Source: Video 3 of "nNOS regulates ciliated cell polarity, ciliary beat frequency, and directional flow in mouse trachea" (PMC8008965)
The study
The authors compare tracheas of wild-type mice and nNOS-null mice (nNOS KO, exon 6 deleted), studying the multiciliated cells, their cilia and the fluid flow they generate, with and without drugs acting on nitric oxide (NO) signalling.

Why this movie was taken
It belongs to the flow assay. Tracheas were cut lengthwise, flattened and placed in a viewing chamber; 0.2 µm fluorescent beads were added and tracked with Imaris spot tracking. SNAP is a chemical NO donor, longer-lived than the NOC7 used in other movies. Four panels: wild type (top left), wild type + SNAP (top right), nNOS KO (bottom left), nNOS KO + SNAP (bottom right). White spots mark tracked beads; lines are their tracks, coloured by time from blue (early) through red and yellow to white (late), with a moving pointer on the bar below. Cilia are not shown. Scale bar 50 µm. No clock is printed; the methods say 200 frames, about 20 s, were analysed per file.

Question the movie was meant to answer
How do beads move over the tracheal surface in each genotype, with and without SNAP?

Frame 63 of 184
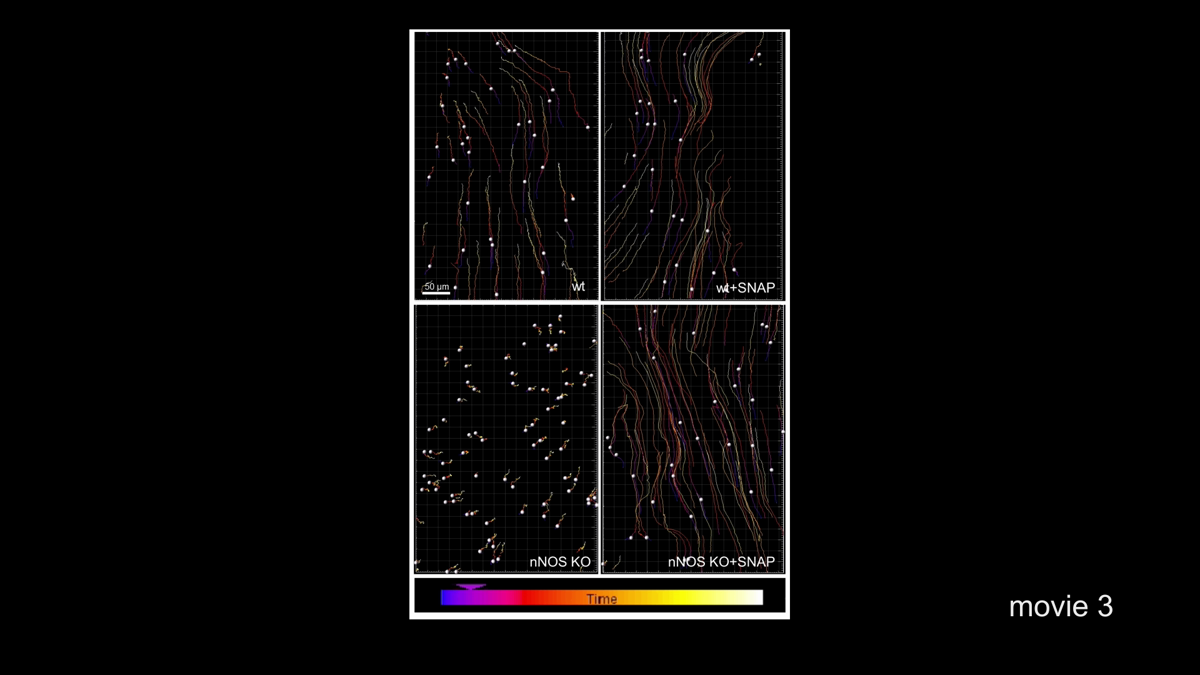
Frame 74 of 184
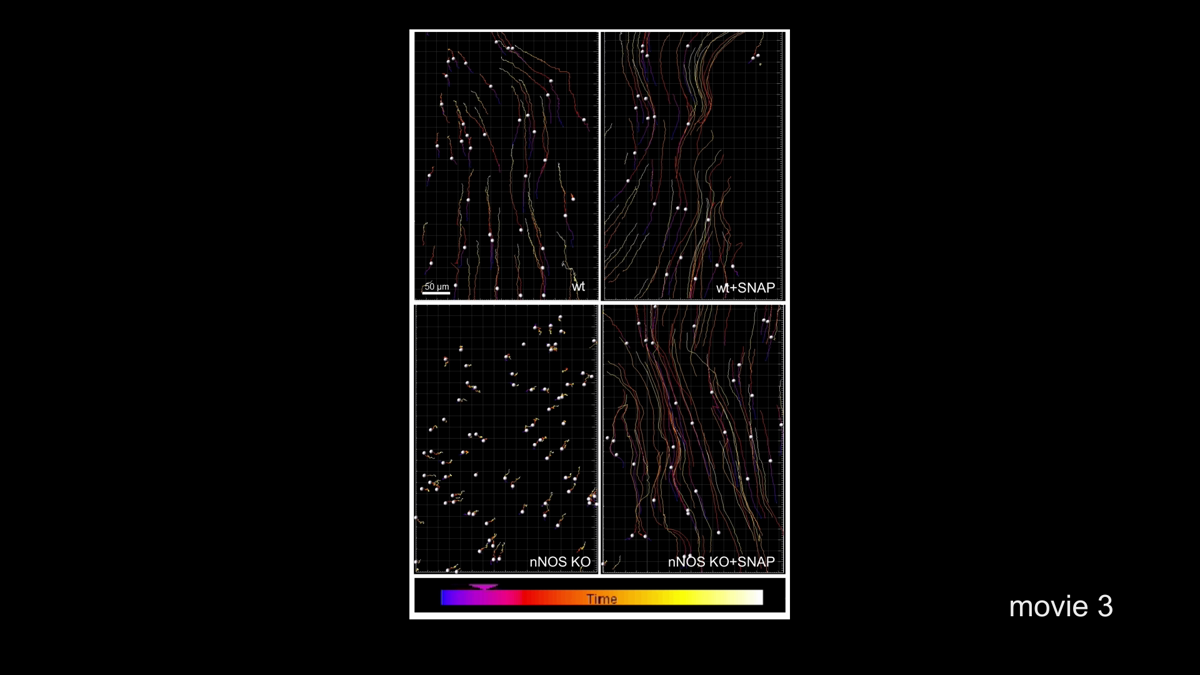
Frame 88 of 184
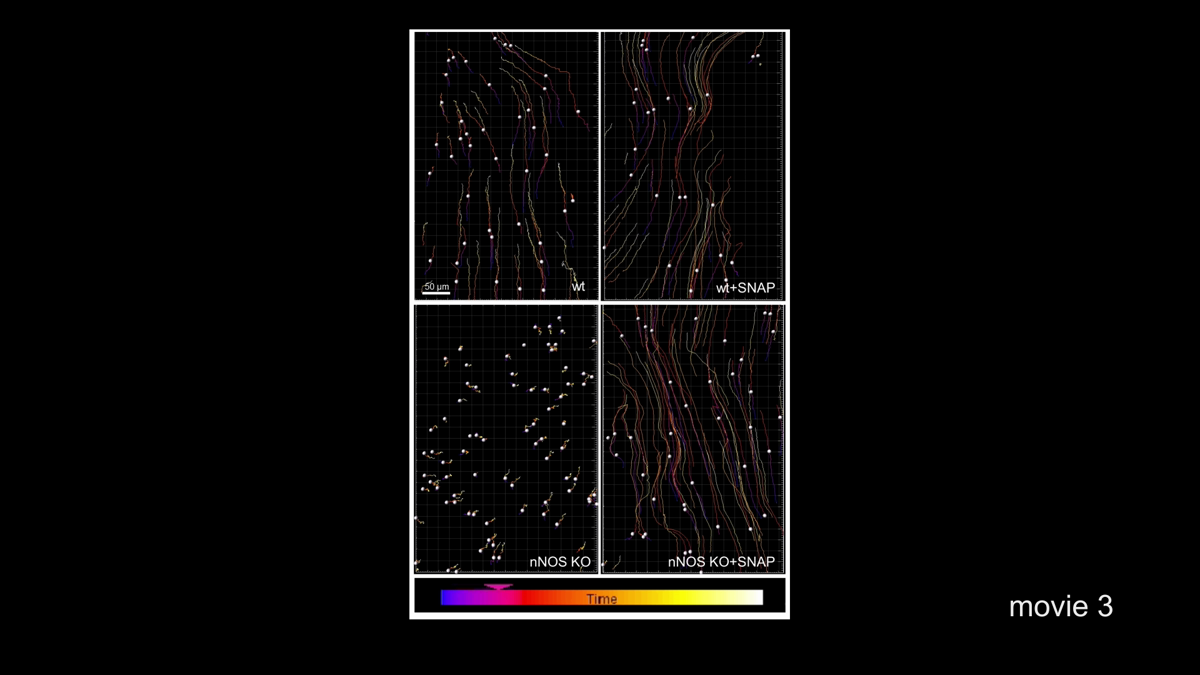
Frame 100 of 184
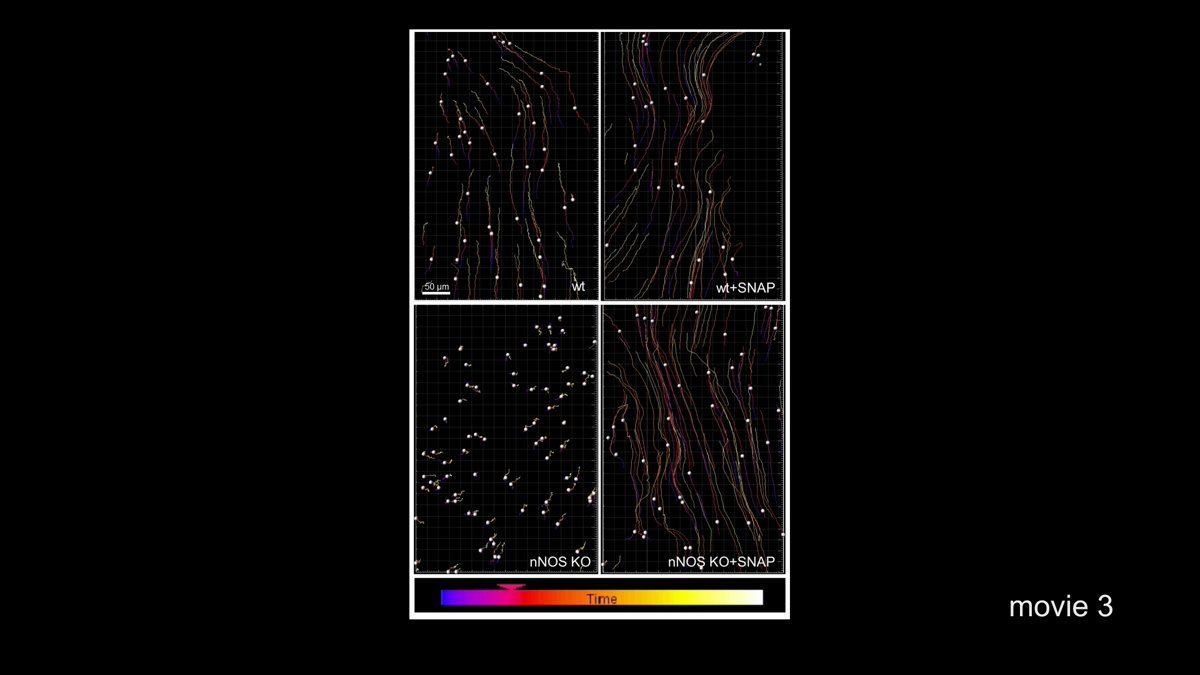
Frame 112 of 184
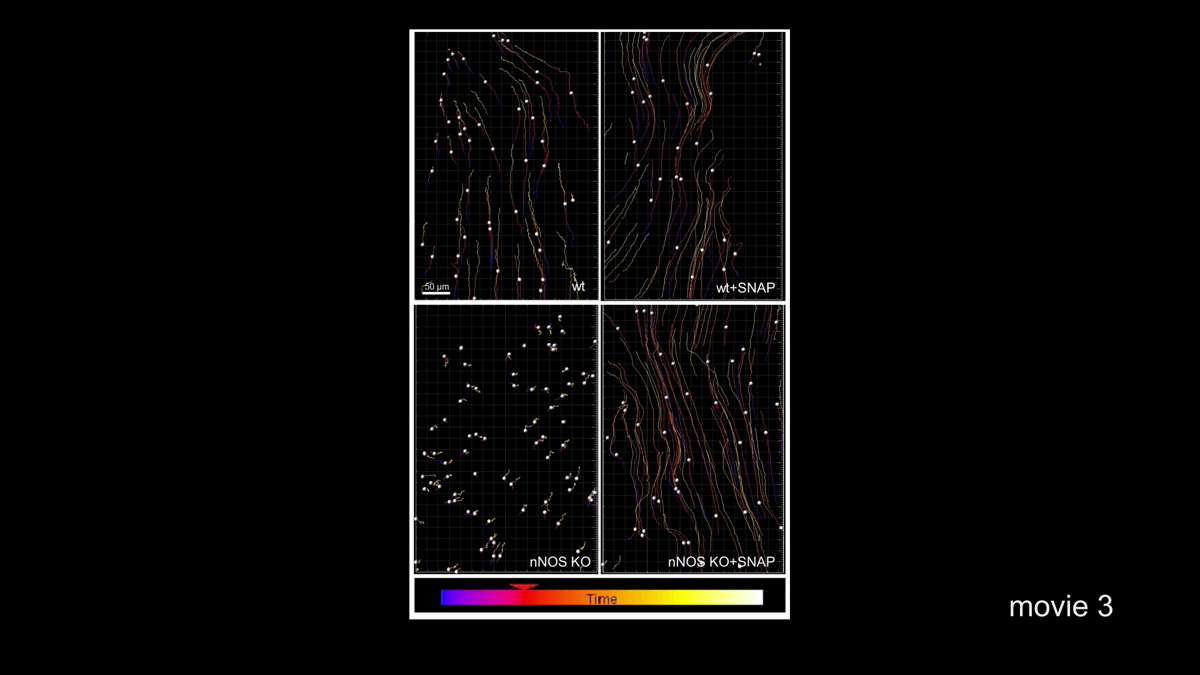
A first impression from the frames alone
Null epithelium leaves a slow bead drift that differs in direction and size from place to place. Frames: single steps of 1-3 µm look like diffusion, but steps in the same direction add up. By frame 184 many beads sit partway along tracks that lean alike. Drift is about 3 µm and mostly sideways at one end, and about 11 µm and oblique at the other. Established: a stage shift or uniform chamber flow would move all beads alike. Inference: null cilia may still pump weakly, with local directions that do not add up to transport. A slow swirl in the chamber is the main rival.

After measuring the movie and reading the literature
Mutant windpipe beads share a slow, turning drift
In one view of a mutant mouse windpipe, beads that seem only to jiggle share a slow drift that is nearly sideways at one end and larger and oblique at the other, but what drives it is untested and the turn was not seen in the other mutant movies.

Airway cilia normally push fluid one way. In the nNOS-null panel the beads look almost still, and the first reader noticed that small steps add up to a drift that differs between the two ends. Two limits come first: no movie has stopped cilia or rotated tissue, so the cause cannot be tested, and the turn in direction was seen in 0 of 3 other null movies.

The observation holds in this one field. I tracked 64 beads. Over the displayed half of the recording they move on average 7.6 µm right and 4.8 µm up. The top quarter (11 beads) drifts 4.8 µm, nearly sideways and with scattered directions; the bottom quarter (10 beads) drifts 15.4 µm at 60°, closely aligned. The gradient also runs across the field, not only along it. A shared stage shift cannot do this (p = 0.0002), the gradient repeats in both halves of the clip, and it survives dropping the ten fastest beads. Against it, the smooth field explains only 36% of the variance, and each bead's sideways drift does not repeat between halves. What remains behaves like diffusion: it grows linearly with time and is not shared by neighbours 25-50 µm apart.

The reader proposed weak pumping whose local directions do not add up. Here they do add up, to a net 9 µm, and no cell-scale pattern persists. Weak pumping itself is plausible, because the paper reports slow, poorly coordinated cilia, rare coordinated areas and reduced flow. A chamber swirl fits almost as well, although the drift converges in the plane, so it is not a purely flat swirl.

Other null movies are mixed. Video 2 has 16 mobile beads going one way, faster on the right, but without a turn. Video 6 has 8 with no common direction. Video 7 has 2.

Speeds need caution. Methods state both 65 fps and 200 frames in 20 s. Wild-type speed fits the first and bead diffusion is closer to the second. The null drift is about 0.9 or 6 µm/s, so 'slow' is safe only relative to wild type.

Fig S1B already plots these tracks and their lean; S1F and the angle analysis discard position. Figs 7 and 8, which include other null tracks, were not opened. Swirling or fragmented flow over sparse or poorly ordered cilia is known from a model and from human cultures. What is left as new is a drift map of one field, with its cause unknown.

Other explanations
1. Slow swirl or recirculation in the chamber, including return flow from elsewhere: about 42%. For: smooth across the whole field, no cell-scale structure. Against: in-plane convergence of -4.9 µm per 100 µm (95% -7.0 to -2.9) means it is not a purely flat swirl; nothing decisive. 2. Stage shift or sample rotation: about 4%. A uniform shift cannot give the gradient (p = 0.0002); rigid rotation needs equal and opposite cross-gradients, measured 3.6 and -0.9. A uniform part could still be stage motion. 3. Diffusion or tracking noise alone: about 1%; mean sideways drift is about 12 standard errors and the gradient repeats in both halves. 4. Beads at different heights in a sheared flow: about 3%; could mimic differences in size, but not easily a turn in direction.

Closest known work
Nearest: PMC8008965 (opened), same recording; reports weak, poorly coordinated null flow and plots these tracks (S1B). Left as new: only the measured map of drift against position in one field. PMC12779159 (opened, passages): simulated cilia patches with mouse-like spacing; low density gives local rotation and fragmented flow; a model about density, not nNOS. PMC7242329 (opened, passages): human bronchial cultures and model with poorly aligned, swirly and aligned regimes; mucus present, different tissue. PMC9513604 (opened, passages): Prickle airway polarity; passages returned were references only, no bead map seen. PMC9357487: tried, not in the open collection, unread.

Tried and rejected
Uniform stage drift (permutation test), rigid rotation (gradient shape), diffusion alone (gradient repeats in both halves), persistent cell-scale flow (residuals do not repeat), dominance by a few fast beads (r 0.53 without the 10 fastest). Clock from diffusion: D = 0.28 µm² per displayed step, each about 2.5 source frames; on 20 s this is about 1.1 µm²/s, on 65 fps about 7, against 2.2-2.5 for a 0.2 µm bead in water (Stokes-Einstein). Wild-type median 63 µm per half clip is about 6 µm/s on the 20 s clock or 41 at 65 fps, against 46.8 published. The two tests disagree, so the clock is unresolved. First crop was off target and redone.

